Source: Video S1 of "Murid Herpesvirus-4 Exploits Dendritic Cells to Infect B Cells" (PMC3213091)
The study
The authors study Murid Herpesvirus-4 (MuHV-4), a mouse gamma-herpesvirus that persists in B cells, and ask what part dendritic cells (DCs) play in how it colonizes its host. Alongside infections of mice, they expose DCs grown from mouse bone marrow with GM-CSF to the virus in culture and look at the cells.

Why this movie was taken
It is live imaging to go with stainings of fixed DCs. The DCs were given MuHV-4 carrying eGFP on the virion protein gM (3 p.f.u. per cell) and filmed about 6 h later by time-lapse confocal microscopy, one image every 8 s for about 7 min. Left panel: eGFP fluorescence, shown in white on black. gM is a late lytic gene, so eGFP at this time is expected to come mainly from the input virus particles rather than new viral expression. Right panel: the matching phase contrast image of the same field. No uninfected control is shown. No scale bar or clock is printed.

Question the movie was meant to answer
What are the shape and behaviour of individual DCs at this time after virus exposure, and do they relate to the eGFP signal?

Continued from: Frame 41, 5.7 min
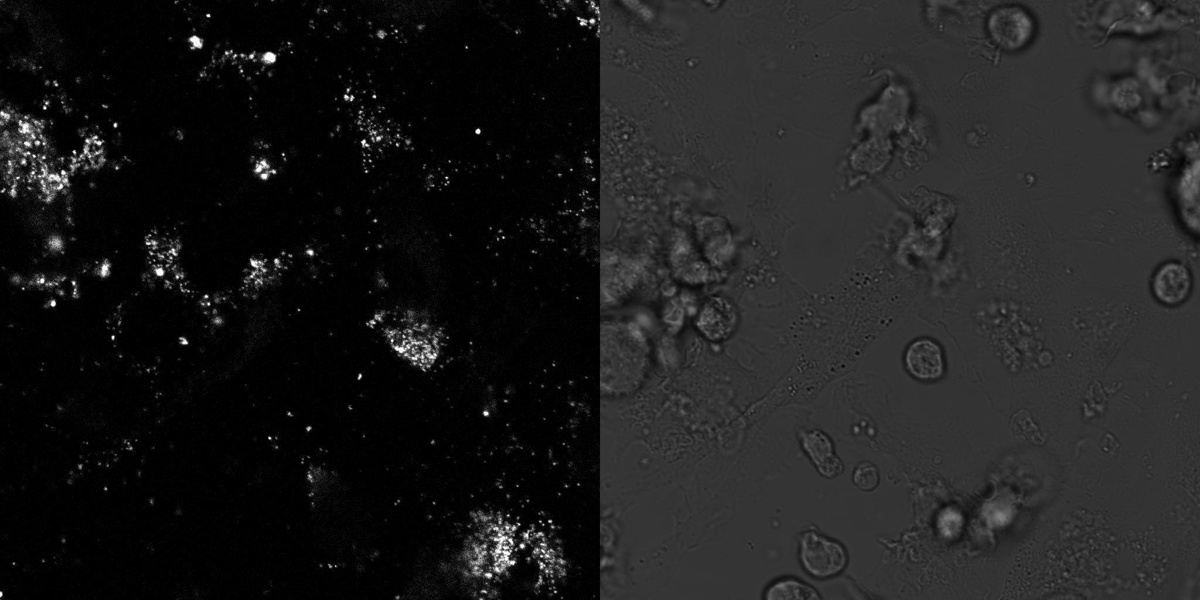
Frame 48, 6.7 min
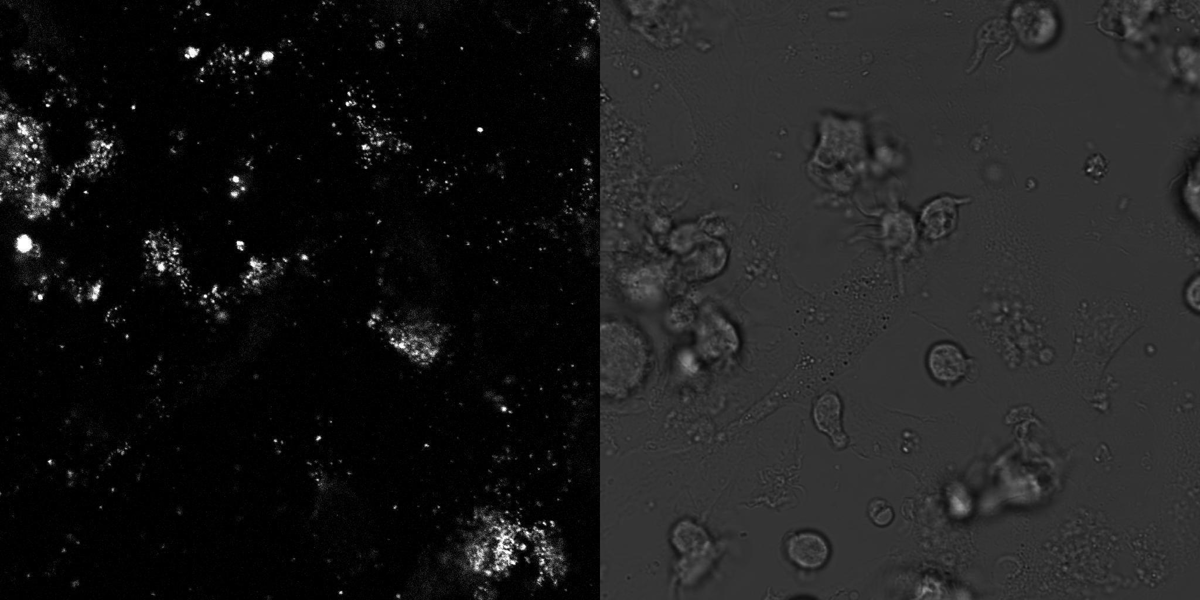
The central DC-like pair, which overlap had made look like one cell for a time, separates again into two. The cluster broadens at 6.0 min, then a granular body slides out beside the spiky one; overlap explains this better than division, since no mitotic stages appear. Both still show little gM-eGFP in this plane.

Their upper neighbour elongates, then opens into an angular ruffled cell. The gM patch follows its lower folds sideways, nearly vanishes into a faint haze at 6.6 min and partly returns, which favours virion cargo in or on this cell, moving through focus.

A weakly labelled cell enters at lower left, spreads a broad veil, rounds up and ruffles again within about a minute. The peanut-shaped cell becomes a teardrop after shifting about its own width, consistent with crawling.

In the left clump the blurred body sharpens into an intense spot, again by focus. The flat, heavily labelled cells stay anchored but are not static. In the upper-left one a labelled lobe draws away from the main mass, leaving a thinning bridge of puncta. In the central one sharp puncta blur into haze and the in-plane signal falls to about half its starting level, probably as part of the cell leaves the plane, though loss of label is not excluded.

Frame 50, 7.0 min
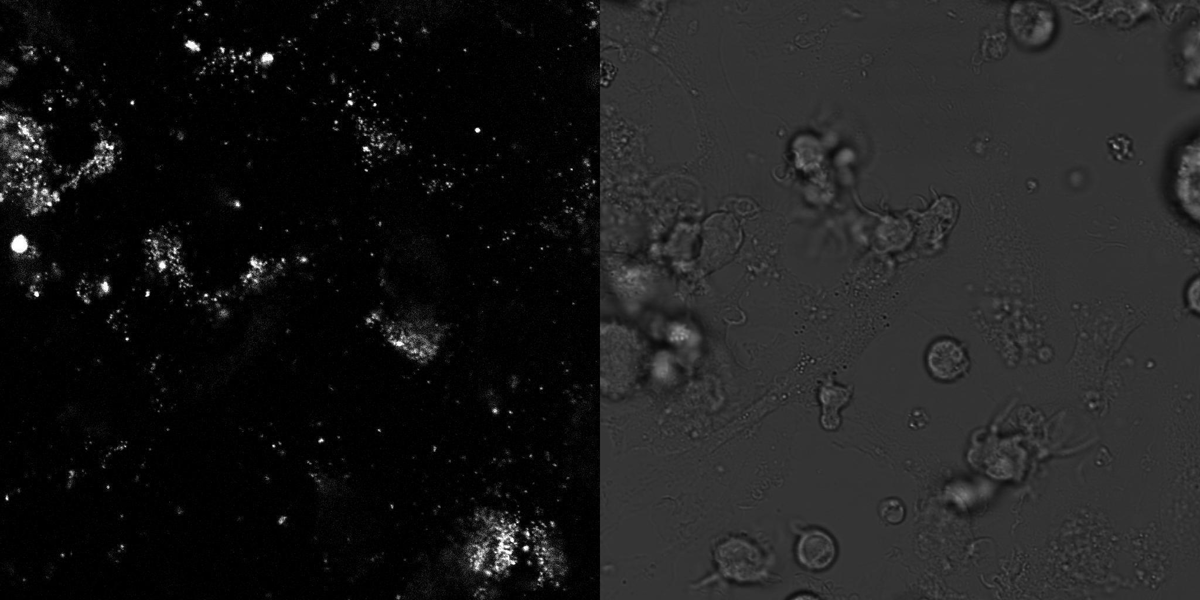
The DC-like cells keep rebuilding their surfaces to the end. The upper central cell goes from angular to rounded and then to a compact, blurred group of lobes, probably contracting and lifting off the substrate. Its gM-eGFP puncta smear into a haze at 6.9 min before all but one spot is lost, direct support for label leaving the focal plane rather than being degraded.

Below it, the granular cell of the central pair stretches and presses against its partner, with little gM visible. The lower clump spreads ruffles and long processes, the newcomer at lower left flattens with pointed extensions, and the neighbouring round cell puts out a short protrusion. The teardrop cell becomes constricted, with a ruffled end.

Most heavily labelled flat cells still barely move, though the central one shows well under half of its starting signal. Over seven minutes, the most abundant in-plane gM goes with anchored, spread cells, but vigorous remodelling occurs both with and without visible gM: the upper ruffled cell, the upper central cell and the cell that left the lower clump all carried label while they moved. Focus changes and the lack of an uninfected control mean this cannot show that virus causes either behaviour.

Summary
DCs in this mixed GM-CSF culture survey their surroundings with ruffles, veils and processes, probably driven by actin turnover and myosin contraction, while endocytic uptake can concentrate virions inside cells. Two behaviours ran side by side throughout. Broad, flat granular cells stayed mostly anchored from 0 to 7.0 min and held the largest areas of gM-eGFP as dense puncta that mainly shuffled locally. They were not static: one labelled edge beneath the left clump lost nearly all signal by 3.6 min, a sheet at lower left crept about a round cell's width, and the central granular cell blurred to about 40% of its starting signal. Compact DC-like cells rebuilt their surfaces within 8 to 30 s. The central pair radiated spikes and withdrew them (0.6 to 4.4 min), extended one long process by 5.0 min, then lost it within about 8 s. One cell left the lower clump at about 1.4 min and the field by 4.1 min. At about 5 min a ruffled cell reached a large, weakly attached cell, which was displaced. Some round cells grew points or changed shape. Several gM clusters over moving cells vanished and returned, so much of their apparent change reflects focus, not synthesis or degradation.

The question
Partly answered. Shape and behaviour are clear: individual cells are flat and anchored, ruffled and motile with long, short-lived processes, or round and mostly quiet (0, 1.4, 3.0, 5.0 min). They relate only loosely to gM-eGFP. The heaviest signal stays over flat cells, and the central pair remodels with little visible label. Yet at least three motile cells carried gM while they remodelled: the upper ruffled cell (0 to about 4.9 min, again at 5.4), the upper central cell with its granular sheet (to 6.9 min), and the cell that left the lower clump (0 to 1.6 and about 3 min). Visible label and vigorous movement are therefore compatible, and absence of label in one plane proves little. In this study's movie taken 20 h later, eGFP also lies along long, thin processes of adherent cells, a pattern rare here. Overlapping cells blur ownership, and no uninfected control or DC marker shows that virus causes either behaviour.

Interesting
1. Some gM signals look ring-like (0.3 to 0.9, 1.6, 3.0 min). MuHV-4 is reported to fuse only on reaching late endosomes (PMC3807390). As gM is a membrane protein, it may lie in the limiting membrane of large endosomes after virion fusion, or virions may line them. Low confidence. Test with LAMP1 or EEA1, a capsid label and electron microscopy.

2. gM puncta line up along a flat cell's drawn-out end (1.1 to 2.6 min), and a labelled lobe of the upper-left cell draws away, leaving a thinning bridge of puncta (3.4 to 7.0 min). This could be endosome transport on microtubules, or label carried along as the cell changes shape. Moderate confidence in the pattern, low in the mechanism. Test with a tubulin label, nocodazole and a surface wash or protease treatment.

3. Long processes and strands join or approach neighbouring cells (5.0, 5.7, 7.0 min). They might sample neighbours or pass on virus, but no gM transfer was seen. Moderate confidence in contact, very low in transfer. Test with membrane dyes, three-dimensional imaging and co-culture of labelled and unlabelled cells, compared with mock-infected cultures.

